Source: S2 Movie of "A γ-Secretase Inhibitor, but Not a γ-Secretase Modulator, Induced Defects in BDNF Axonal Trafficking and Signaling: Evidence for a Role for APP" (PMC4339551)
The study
The authors treat cultured embryonic rat neurons with drugs that act in different ways on γ-secretase, an enzyme that cuts amyloid precursor protein (APP), and test whether axonal transport, signalling and neuronal structure are affected. The drugs are an inhibitor, BMS-299897, and a modulator, sGSM41; vehicle is 0.1% DMSO.

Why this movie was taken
It is the BMS-299897 condition (1 µM, 24 h) of a set that also includes vehicle and sGSM41. Rat E18 hippocampal neurons (day 7 in vitro) grow in a microfluidic chamber whose microgrooves separate distal axons from cell bodies. BDNF, a neurotrophic factor, tagged with quantum dots (QD655) was added to the distal axon side for 2 h before imaging. White spots are QD-BDNF signal; the axons themselves are not labelled. Single panel, microgroove area, 100x objective, 37°C. Right is towards the cell body (retrograde), left is away from it (anterograde). 1 frame/s, printed clock 0 to 119 s. Scale bar 5 µm.

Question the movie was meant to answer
How do QD-BDNF signals behave in axons of neurons treated with this drug, in terms of whether they move, in which direction, how fast and how far?

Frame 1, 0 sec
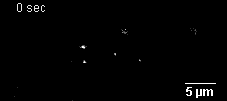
Distal axons of these hippocampal neurons have had two hours to take up QD-BDNF. In other work, BDNF binds TrkB at the axon terminal, the complex is endocytosed, and dynein pulls the resulting signalling endosome along microtubules toward the cell body, typically at around a micrometre per second with pauses and occasional reversals. That cargo carries survival and growth signals to the soma. γ-Secretase cuts the membrane stubs left after APP is shed, so 24 h of BMS-299897 should let APP C-terminal fragments build up. Such fragments have been proposed to disturb endosomes and their transport, and the movie tests whether this traffic still runs.

At the start, the roughly 37 µm of microgroove in view holds only a few QD-BDNF signals: four compact spots, two diffuse patches and some barely detectable specks. Because the QDs were given only on the distal side, the compact spots are probably endosomes that axons have already carried into the grooves, although QDs stuck to a surface would look the same. The diffuse patches may be carriers out of focus. The spots lie at different levels across the field, so several unlabelled axons may be involved. One frame cannot tell moving from stalled cargo.

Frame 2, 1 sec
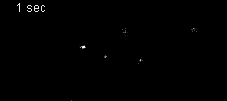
At least one QD-BDNF carrier appears to be moving along an axon, while other signals stay put. The brightest spot, both diffuse patches and the compact spot nearest the cell-body side hold their places, consistent with paused endosomes or surface-stuck QDs; one second cannot separate these.

Two of the four compact spots are no longer where they were, and one spot now lies between their former positions. All three positions fall almost on one line, suggesting a shared axon. The trailing spot may have run about 3.5 µm toward the cell body, or the leading one about 1.5 µm away from it. The first would be a fast, probably dynein-driven run, the second a kinesin-driven or reversing one. Either reading requires the other signal to have vanished, perhaps because its QD blinked off or it left focus. In other work, such blinking suggests very few QDs per endosome. Direction is therefore unresolved.

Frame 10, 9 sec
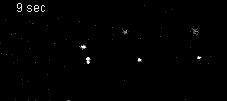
One QD-BDNF carrier is travelling away from the cell body in a stop-and-go run. It covers roughly 3 µm from 1 to 9 s, with a fast stretch near 1 µm/s between 2 and 4 s, then slower progress broken by short backward steps at 5 and 8 s. Kinesin probably drives it, or temporarily outcompetes dynein on an endosome carrying both motors.

This settles the earlier ambiguity. The distal spot missing at 1 s is back near its old place at 2 s, so it most likely blinked off, and the leading carrier moved anterogradely. The distal spot itself shifts about 0.6 µm toward the cell body by 3 s, blinks off at 4-5 s, and returns at that new place. By 9 s the two lie side by side, still resolvable, so they may be on adjacent tracks or neighbouring axons; nothing shows fusion.

The other earlier signals make no net run. A further carrier appears at 8 s near the cell-body end of the view and shifts about 0.6 µm retrogradely by 9 s, too brief to establish a run. Some cargo clearly remains mobile under BMS-299897.

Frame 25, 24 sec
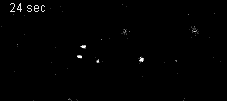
QD-BDNF carriers are switching direction repeatedly, as expected if dynein and kinesin compete on the same endosome. The carrier that appeared near the cell-body end at 8 s gains 1.5 µm retrogradely by 10 s, falls back 2 µm by 11 s, and recovers about 1 µm. At 13 s a second spot lies about 2.3 µm closer to the cell body, and only that one remains at 14-15 s, so either the carrier jumped during the exposure or a different one took over. A dimming signal then steps anterogradely from there, seen at 16, 20, 23 and 24 s, covering about 6 µm in 9 s despite the gaps; it is probably one carrier reversing.

The side-by-side pair separates, confirming two carriers. One creeps toward the cell body at roughly 0.17 µm/s from 14 s, covering about 1.7 µm, much slower than typical dynein runs. The other shuttles over about 2.6 µm with little net progress after 12 s, including a 2.6 µm anterograde jump between 17 and 18 s. It stays on its own line, about 0.7 µm to the side, so the two may use separate tracks or axons. The mid-groove carrier wavers by about a micrometre; the brightest spot and the diffuse patches stay put.

Motors still work under BMS-299897, but this movie alone cannot attribute the reversing to the drug.

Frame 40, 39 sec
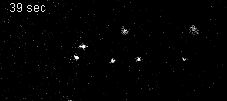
Dynein can still drive sustained runs in BMS-299897-treated axons, but other carriers keep reversing. The QD-BDNF signal nearest the cell body travels about 5 µm retrogradely from 24 to 29 s, near 1 µm/s, within the range reported for signalling endosomes in other work. It then turns back, fading as it loses about 2.5 µm by 33 s, and is lost by 34 s. The spot on the same line at 39 s, another 1.5 µm distal, fits the same carrier continuing away from the cell body, but the gap leaves that unproven.

The carrier that had been creeping speeds up to about 0.5 µm/s, covers 2.7 µm retrogradely by 29 s, then parks. Its earlier slowness was therefore not a fixed limit. Its former neighbour shuttles over about 4 µm, with single-second steps up to 1.6 µm, and ends near its start, as expected if dynein and kinesin alternate on one endosome. The mid-groove carrier drifts about 1 µm anterogradely, then partly returns.

The brightest compact spot and the diffuse patches stay still, either docked or surface-stuck.

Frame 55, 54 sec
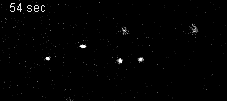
Each endosome still seems to set its own direction in BMS-299897-treated axons. The shuttling QD-BDNF carrier now makes its longest net anterograde excursion, about 4.7 µm, in bursts. It steps 1.9 µm away from the cell body in the first second, wavers and regains about 1 µm by 44 s, then runs 2.6 µm at 1.3 µm/s between 47 and 49 s. After a short retrograde step it jumps 2.2 µm further between 52 and 53 s and slips back 1 µm. Kinesin is probably winning for longer here, with dynein still interrupting.

Its former neighbour stays parked until about 49 s, then resumes retrogradely, gaining 1.3 µm at roughly 0.25 µm/s. Opposite movements at the same time argue against an axon-wide switch and favour regulation on each cargo, assuming a shared axon.

The carrier nearest the cell body fades after 40 s. Dim signals on its line appear at 43 s, about 2.5 µm toward the cell body, and at 45-48 s, about 2-3 µm distal of its 39 s position, before nothing is seen. One carrier reversing and blinking would explain them, though identity is unproven. The mid-groove carrier wavers within half a micrometre; the brightest spot and diffuse patches remain stationary.

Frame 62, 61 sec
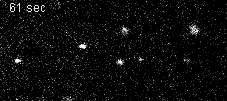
Kinesin-type movement now dominates the mobile cargo in this BMS-299897-treated groove. The former shuttling QD-BDNF carrier travels another 4.9 µm away from the cell body, averaging 0.7 µm/s. It advances about 1.5 µm in the first second, slows, backs up about 0.6 µm at 57 s, steps 1.6 µm onward by 58 s, and continues at 0.3-1.1 µm/s. Its net displacement since 39 s is now nearly 10 µm, so it has moved from shuttling to net anterograde transport, although dynein still interrupts. Dynein is probably less engaged on this endosome, though uneven track conditions could also explain the speed changes.

A faint carrier appears near the cell-body side at 57 s, moves about 2 µm retrogradely by 58 s, then reverses and runs about 3.5 µm anterogradely by 61 s, near 1.2 µm/s, though unseen at 59 s. It may be the earlier lost carrier returning, or a different one.

The two compact mid-groove carriers make no net progress along the axon, so the recent retrograde creep has paused. One brightens and dims in place, consistent with QD blinking or focus changes. The brightest spot and the diffuse patches remain stationary.

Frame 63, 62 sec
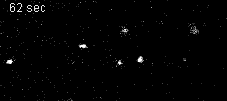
Kinesin-type transport carries the formerly shuttling QD-BDNF endosome further away from the cell body, by about 1.2 µm in this one second. That is a typical fast step for it, well below its quickest jumps, and brings its net anterograde displacement since 39 s to roughly 11 µm. Its motors evidently still support ordinary fast transport under BMS-299897, with dynein probably contributing little opposing force for now. Why an endosome loaded at the distal side is heading back there is not shown, and this movie alone cannot put it down to the drug.

The faint carrier toward the cell body shifts only about 0.4 µm in the same direction, so its earlier fast run has slowed or paused, though so dim a signal is hard to place exactly.

The two mid-groove carriers stay parked. The one nearer the cell body brightens sharply in place although background and diffuse patches fade together, as they would if the display were rescaled. Its gain is therefore its own, and QD blinking or a focus change explains it better than newly arrived cargo, which is not seen.

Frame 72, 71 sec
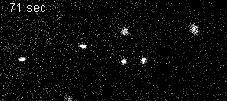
Dynein regains the upper hand on the endosome that had made the long anterograde run. This QD-BDNF carrier jumps about 1.4 µm toward the cell body by 63 s, is pulled 1.8 µm back by 65 s, then gains about 2.4 µm retrogradely by 71 s in short steps of up to 0.9 µm with slight backslips. Its anterograde run was therefore a phase, not a fixed commitment, and both motors probably stay attached.

The faint carrier does the opposite, so its slowdown at 62 s was brief: it covers about 2.2 µm anterogradely by 64 s, is unseen at 65-66 s, and probably reappears 2.7 µm further on at 68 s. It then fades about 2 µm short of the parked mid-groove carrier, with no sign of fusion.

Both mid-groove carriers edge 0.6-0.7 µm retrogradely, at slightly different times, while the stationary spot stays put, which rules out stage drift. Their dimming at 65-66 s and recovery fit QD blinking. Bidirectional transport thus continues under BMS-299897.

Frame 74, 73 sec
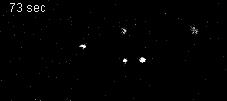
The endosome that dynein had been pulling back toward the cell body drops out of view abruptly, so its retrograde run can no longer be followed. It is as clear as the stationary compact spot at 71 s but absent at 72 and 73 s, while that spot persists. Leaving the distal edge would require a reversal and about 3.5 µm in one second, beyond even the 2.6 µm of its largest single-second jump. QD blinking or loss of focus is therefore more likely than exit or loss of the cargo.

The two mid-groove carriers stay essentially parked, with only 0.2-0.4 µm of opposing jitter. The one nearer the cell body brightens without another carrier visibly joining it, consistent with QD emission or focus changes rather than fusion. Background and diffuse patches fade together, which again suggests display rescaling and not a change in the cargo.

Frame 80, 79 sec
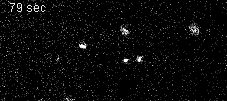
The two mid-groove endosomes stay close to where they parked, but both are nudged along the axon by small opposing motor forces. The QD-BDNF carrier nearer the cell body slips about 0.6 µm anterogradely from 75 to 79 s. Its neighbour backs up about 0.4 µm by 77 s, then moves about 0.6 µm retrogradely, narrowing the gap from roughly 2.8 to 2.2 µm. The stationary compact spot hardly shifts, so these are carrier movements, probably brief motor pulls or slack in a tether rather than runs.

The carrier nearer the cell body vanishes at 77 s and returns at 78 s while its neighbour stays bright, better evidence for QD blinking than the earlier dimming.

A faint signal at 79 s lies about 6 µm toward the cell body from where the former long-run carrier was lost at 71 s. If it is the same endosome, dynein kept it moving at about 0.7 µm/s while unseen, but a single dim appearance against strong noise cannot establish this.

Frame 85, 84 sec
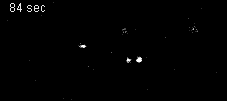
Kinesin-type transport drives the faint distal endosome away from the cell body. Its QD-BDNF signal covers about 4.6 µm from 79 to 83 s, averaging 1.15 µm/s and peaking near 1.8 µm/s between 81 and 82 s, though it is unseen at 80 s. These successive positions show it is real cargo. They weaken my suggestion of steady dynein transport while the long-run carrier was unseen: the same endosome would have had to reverse, and this may be a different carrier. Its absence at 84 s is uninformative, because display rescaling also suppresses the diffuse patches.

The mid-groove pair remains largely parked. The more distal endosome slips about 0.5 µm retrogradely, mostly in the last second, closing the gap to roughly 1.7 µm. The other dims by 83 s and brightens sharply at 84 s with no visible arrival, probably from QD blinking or focus. Fast anterograde motion and parking thus coexist under BMS-299897, again favouring control at each cargo.

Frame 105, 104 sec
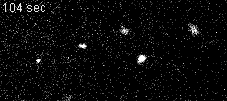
The two mid-groove endosomes converge until they can no longer be resolved. The distal partner resumes its retrograde creep and lies about 1.2 µm from its neighbour by 86-87 s; the gap narrows further from 91 s, the outlines merge at 92-94 s, and by 104 s only one compact QD-BDNF signal remains. From 94 to 98 s this joint signal shifts about 0.7 µm toward the cell body, then stays. It is larger than either partner was alone, while the stationary spot is little changed, so two overlapping cargoes explain it better than loss of one. Close passage, tethering and fusion cannot be told apart while they overlap.

The distal endosome that had made the fast anterograde run stays in the same stretch of groove. Faint at 85-86 s and bright by 88 s, it darts about 2.7 µm away from the cell body between 89 and 90 s, probably under kinesin, the fastest step yet if this is one carrier. It wavers over about 1 µm until 99 s, then steps toward the cell body, reverses by 1.5 µm at 102 s, and by 104 s is nearly 4 µm retrograde of its 90 s position. Fast switching and slow convergence thus proceed side by side under BMS-299897. The diffuse patches and stationary spot have not moved.

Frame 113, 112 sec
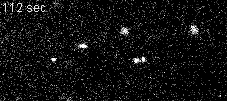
The two mid-groove endosomes separate again, so their overlap did not end in lasting fusion. The single QD-BDNF signal of 104 s resolves by 105 s into two lobes about 0.7 µm apart, and by 112 s they are about 1.2 µm apart, mainly because the distal lobe slips back anterogradely. The lobes keep the same slight sideways offset as before they merged, which fits two carriers on neighbouring tracks passing into overlap, although brief tethering is possible. Their later dimming is probably QD emission or focus.

The compact distal carrier reverses sharply: 0.8 µm retrogradely by 105 s, 2.2 µm anterogradely by 107 s, a near-pause until 109 s, then about 4.4 µm retrogradely by 111 s. At 110 s it is caught part-way as a stretched signal, so the run is followed and speeds up from about 1.7 to 2.7 µm/s. That is probably dynein-driven and about as fast as its earlier anterograde dart, so both directions reach high speed under BMS-299897. It has nearly stopped by 112 s. The stationary spot and diffuse patches hold position.

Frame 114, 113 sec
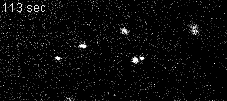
Dynein probably resumes pulling the distal endosome toward the cell body after only a brief pause. The QD-BDNF carrier, which had almost stopped by 112 s, advances about 0.7 µm retrogradely in this second. It does not return to the roughly 2.2 µm/s inferred for its preceding run, but 0.7 µm/s is within the ordinary range for signalling endosomes in other work. The stationary compact spot shifts by less than 0.1 µm, so this is cargo movement rather than stage drift. The near-stop was therefore a pause within retrograde transport, perhaps a short motor stall or an opposing kinesin pull, and not the start of another reversal.

The mid-groove endosomes remain about 1.1 µm apart, each displaced only about 0.2 µm anterogradely, no more than their usual jitter. The distal partner brightens without any visible arrival, consistent with QD emission or focus. The stationary spot and diffuse patches hold position.

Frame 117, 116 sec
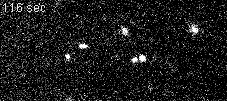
Dynein and kinesin are still trading control of the distal endosome within seconds. The QD-BDNF carrier jumps about 1.5 µm away from the cell body by 114 s, dims, and at 115 s appears only as two faint patches about 1.2 µm apart. By 116 s it is compact again, about 3 µm retrograde of its 114 s position, so it averaged 1.5 µm/s over those two seconds and gained about 1.5 µm retrogradely overall. Fast movement during the exposure could have smeared its signal at 115 s, though QD blinking is possible; the stationary compact spot stays bright, so the change is specific to this cargo. My note at 113 s read the near-stop as a pause within retrograde transport, but that recovery lasted only one second before the carrier reversed.

The mid-groove pair stays parked and separate, shifting by about 0.2 µm. Their brightness swaps without any visible arrival, again favouring QD emission or focus over cargo exchange. The diffuse patches hold position.

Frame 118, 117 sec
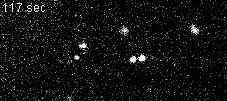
Dynein is probably sustaining the distal endosome's latest run toward the cell body. The QD-BDNF carrier gains another 1.5 µm or so retrogradely in this second, matching its average over the previous two, so it has now covered about 4.5 µm in 3 s with no reversal seen at this sampling. Kinesin's pull at 113-114 s therefore gave way to a fast retrograde phase, at the upper end of speeds reported for signalling endosomes in other work.

The carrier stays compact while moving this fast, which weakens my suggestion that motion during the exposure smeared it at 115 s, unless it moved mainly between exposures. It is nearing the stationary compact spot's position along the groove, but on a line nearly 2 µm to the side, so the parked cargo is unlikely to obstruct it.

The distal mid-groove endosome slips about 0.3 µm anterogradely while its partner hardly shifts, widening their gap slightly and still arguing against fusion. The stationary spot and diffuse patches hold position. Fast dynein-type transport remains possible under BMS-299897.

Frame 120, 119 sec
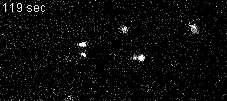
Dynein-type transport of the distal endosome turns out to be stop-and-go: the QD-BDNF carrier stalls from 117 to 118 s while its signal dims, then advances about 1.1 µm toward the cell body by 119 s. My reading at 117 s of a sustained run was therefore too strong, although no reversal appears. A brief motor detachment or an opposing kinesin pull could explain the stall. The endosome is now level with the stationary compact spot, about 1.5 µm to its side, and has reached that position without visible contact.

The mid-groove pair stays parked and resolvable. The distal partner dims over these two seconds while its neighbour stays bright, again favouring QD emission or focus, and shifts about 0.4 µm retrogradely. The stationary spot and diffuse patches do not move.

The movie ends with motile, reversing and parked cargo all present under BMS-299897. Retrograde transport is clearly not abolished. In the authors' vehicle movie, carriers moved almost only toward the cell body and two crossed out of view, so the frequent reversing here may be a real difference, but one movie per condition cannot establish a drug effect.

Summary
Distal axons take up QD-BDNF. In other work it binds TrkB and enters signalling endosomes, which dynein pulls toward the cell body while kinesin opposes it. γ-Secretase inhibition should build up APP C-terminal fragments; in cultured neurons another inhibitor enlarged and slowed Rab5 endosomes [PMC4721948]. This movie shows neither fragments nor motors.

Most mobile carriers alternated between runs, pauses and reversals. Near the cell-body end, dim carriers reversed within seconds; one ran about 5 µm retrogradely from 24 to 29 s, then turned back. The shuttling carrier went roughly 11 µm anterogradely (39-62 s), turned back, and was lost after 71 s. Another carrier crept some 8 µm retrogradely from 14 to 105 s, mostly parked. It merged optically with a second endosome at about 94-104 s, then separated again. A distal carrier reversed repeatedly from 79 s and ended with about 9 µm net retrograde movement (109-119 s). The brightest spot and both diffuse patches showed no transport, so they may be docked or surface-stuck.

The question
QD-BDNF moves in both directions under BMS-299897, with many pauses and reversals. Runs typically reach 0.5-1.2 µm/s, with single-second steps up to about 2.7 µm. Runs span about 1-5 µm; the longest net movements are roughly 11 µm anterograde and 9 µm retrograde. The shuttling carrier travelled about 55 µm in 70 s for only 13 µm net, and that was anterograde. No carrier crossed the whole field. In the vehicle movie, by contrast, two carriers moved about 20-30 µm toward the cell body at 0.7-0.8 µm/s and reached the edge of the view, a third advanced more slowly, and no long anterograde run was seen. Motors therefore still run fast with the drug, while net progress toward the cell body looks poorer. The sGSM41 movie holds both retrograde runs and a strongly reversing carrier, so reversing is not unique to this drug. With one movie per condition, few carriers, dropouts and inferred identities, a drug effect is suggested, not shown.

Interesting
1. Two endosomes converge in mid-groove, shift together, then part (86-112 s). The site might be a bouton, an actin patch or a break in microtubules. Two vehicle carriers also travelled close together, so pairing needs no drug. Confidence is moderate for shared parking, low for cause. Label synaptophysin, actin and microtubule ends, and ask whether later cargo stops there too.

2. Distally loaded BDNF can travel far back toward the terminal (39-62 s). This could be recycling or a long tug-of-war excursion. The movement is well supported, its purpose unknown. Co-image TrkB with Rab11, Rab5 or Rab7, and follow such carriers to the terminal, in vehicle and drug.

3. Neighbouring carriers move in opposite directions at once (about 49-54 s), so direction is probably set on each cargo. This may not need a regulator: purified dynein and kinesin on one vesicle reverse by themselves [PMC10662051]. Confidence is moderate, because the axons are unlabelled and may be separate. Fill single axons with a dye, track many cargoes, and test whether acutely altering motor adaptors such as JIP1 or huntingtin changes how often they switch direction, with and without the drug.

